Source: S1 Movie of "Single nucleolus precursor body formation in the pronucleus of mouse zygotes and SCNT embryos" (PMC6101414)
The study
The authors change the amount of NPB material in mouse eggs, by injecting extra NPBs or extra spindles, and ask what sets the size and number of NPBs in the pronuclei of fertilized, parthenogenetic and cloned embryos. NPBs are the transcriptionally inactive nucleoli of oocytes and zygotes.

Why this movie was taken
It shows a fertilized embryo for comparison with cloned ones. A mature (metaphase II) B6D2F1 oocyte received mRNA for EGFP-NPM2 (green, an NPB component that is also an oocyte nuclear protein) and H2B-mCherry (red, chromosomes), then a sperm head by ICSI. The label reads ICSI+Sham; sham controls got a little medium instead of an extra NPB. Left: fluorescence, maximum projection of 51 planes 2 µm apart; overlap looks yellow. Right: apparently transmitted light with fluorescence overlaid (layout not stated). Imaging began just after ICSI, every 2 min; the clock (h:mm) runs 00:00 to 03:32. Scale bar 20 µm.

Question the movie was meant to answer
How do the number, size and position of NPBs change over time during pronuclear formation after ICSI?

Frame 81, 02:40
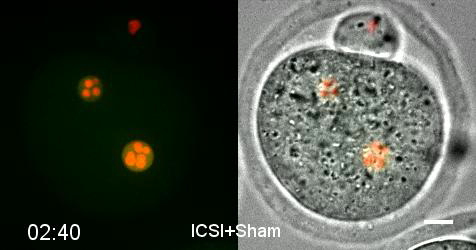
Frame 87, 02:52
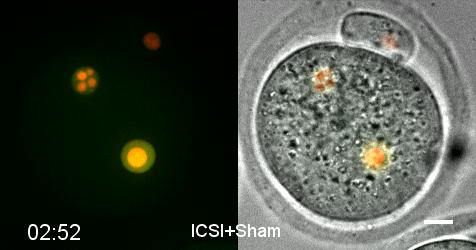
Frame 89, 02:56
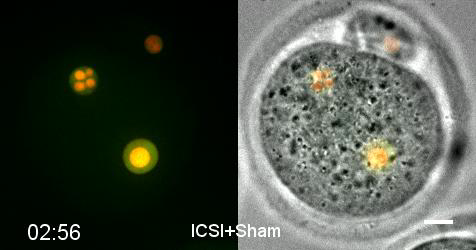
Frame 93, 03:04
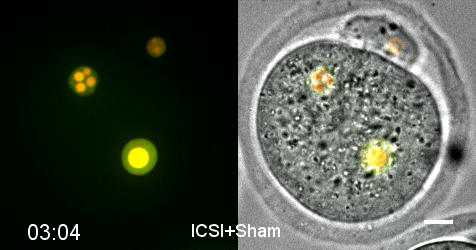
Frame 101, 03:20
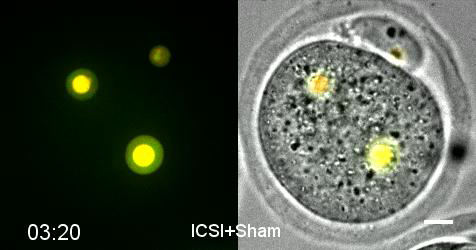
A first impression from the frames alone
NPBs wait as separate neighbours, then nearly all merge within one imaging interval. Seen: several paternal bodies crowd and touch until 02:48 and are one smooth sphere at 02:50. Four maternal bodies persist for more than half an hour, shifting and partly touching, then become one large and one small body between 03:16 and 03:18. Random pairwise droplet fusion would be expected to leave intermediate counts over a longer time. Inference: a barrier, such as intervening or coating chromatin or a resistant surface layer, may hold contacting bodies apart until it gives way, after which one merger brings the next. NPB number would then be set by release of a barrier as well as by the amount of material. Rapid pairwise fusion hidden inside two minutes would look the same, and only two nuclei are seen.

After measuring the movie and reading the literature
Nucleolus precursors linger, then merge abruptly
In both pronuclei of one fertilized mouse egg the last four or five nucleolus precursors joined into one sphere within two to four minutes, whereas in a cloned embryo given extra material the last four took over 40 minutes to join, one at a time.

The cause is untested: the movies are maximum projections every two minutes, so contact in depth, the nature of any barrier and the order of fast mergers cannot be seen.

What is seen is clear. After fertilization the nucleolar material collects into several nucleolus precursor bodies (NPBs) per pronucleus, which end as one. In the paternal pronucleus about seven lobes fall to about five over some 20 minutes, so intermediate counts exist. At 02:48 four or five crowded bodies remain, at 02:50 one sphere of roughly the same summed volume. In the maternal pronucleus four bodies persist about 38 minutes, then two are left at 03:18 and one at 03:20. Focus and summed signal are continuous. So the abrupt ending holds in 2 of 2 pronuclei, in one embryo.

It does not hold everywhere. In the one cloned embryo with extra NPBs the last four bodies joined one at a time over 21 intervals, with one double merger earlier. That ending fits random pairwise fusion (p 0.11-0.40). In the sham clone no fusion was seen for about seven hours.

The first reader proposed a barrier between touching bodies. The evidence is weak. Maternal bodies mostly had visible gaps until the last few frames, so the delay there looks like restricted approach. The sham pairs that seem to touch overlap too much in projection to be touching spheres, so they lie at different depths. The best remaining case is the last pair in the extra-NPB clone, close or abutting for about 38 minutes before merging in one interval.

Constant-rate pairwise fusion is unlikely for the fertilized pronuclei (p about 0.001 or less), but the result weakens to 0.004-0.17 if fewer paternal bodies are counted or the rate rises steeply as they grow and approach. The test was also chosen after seeing the data.

I conclude that waiting is slow and merging fast in the three nuclei that fused. Ordinary fusion on encounter, speeding up with time, is at least as likely as one merger triggering the rest. A zygote-wide switch is unlikely, since the pronuclei differ by 28 minutes.

The paper states that a few NPBs fuse to one, shows before and after images in Fig 3B, and calls the mechanism unclear. Surroundings that delay nucleolar fusion are known. What is left as new is only the timing of the final mergers, to be tested by fast 3D imaging of many pronuclei.

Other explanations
1. Ordinary pairwise fusion on encounter, with a rate that rises as bodies grow and close in, and steps hidden inside 2 min: about 45%, at least as likely as triggering. For: earlier mergers are gradual; the maternal collapse takes at least two steps; gaps close just before; SCNT+NPB fits it; p rises to 0.03-0.17 (maternal) with a steeply rising rate. Against: constant-rate versions give p of 0.0002-0.04 for the maternal and five-body paternal endings.
2. A timed release within each nucleus (chromatin loosening, nuclear content): about 20%. For: nearly all go together. Against: the two pronuclei differ by 28 min, so not zygote-wide; paternal area does not jump; the maternal small body lags.
3. Amount of NPB material, the paper's account: compatible with all the above. For: sham clones do not fuse and extra-NPB clones do. It does not by itself set the timing.
4. Ostwald ripening, less than 5%: waiting bodies do not shrink and the change is abrupt.
5. Splice or focus artefact, less than 3%. Projection does not fake the lasting fall in count, but leaves contact undetermined.

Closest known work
Nearest: PMC6101414 (source, opened): the same embryo and the fusion to one NPB; left over is only the timing of the final mergers.
PMC8613291 (opened): simulation in which a chromatin network puts a roughly 7 kBT barrier before two nucleoli coalesce. Same: delay from surroundings. Differs: a model of human nucleoli, and the passages returned show no multi-body burst.
PMC6879204 (opened): human nucleoli move together before coalescing and take hours to round up, set by nucleoplasm viscosity. Differs: NPBs here are round within 2-4 min.
PMC4649616 (opened): nuclear actin holds Xenopus oocyte nucleoli apart and its disruption gives large-scale coalescence. Differs: drug-induced, gravity-driven, giant nucleus.
PMC11065130 (opened): review; isolated nucleolus-like bodies fuse on contact and few small ones fuse to one in zygotes; no timing in passages returned.
PMC7348780 (opened): review of heterochromatin around NPBs.
PMC9853468 (opened): human NPB migration speed; no match for fusion words.

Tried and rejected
Automatic counts: watershed merged touching paternal bodies and blob detection over-split large or clipped ones; counts rest on enlarged frames, sizes on local watershed. In sham the watershed count moved between 4 and 6 because an overlapping pair was split or not. Sham pairs as evidence of resisted contact: dropped after a check. A strict statistical rejection of pairwise fusion: dropped after a check, since p depends on the rate law and body count. Intensity as a conservation test: only rough, because channels clip. Physical lengths: scale bar disagrees with egg size. Searches for burst-like fusion of NPBs or condensates found none, in open titles and abstracts only; the NPM2/heterochromatin paper cited by the source was not found.

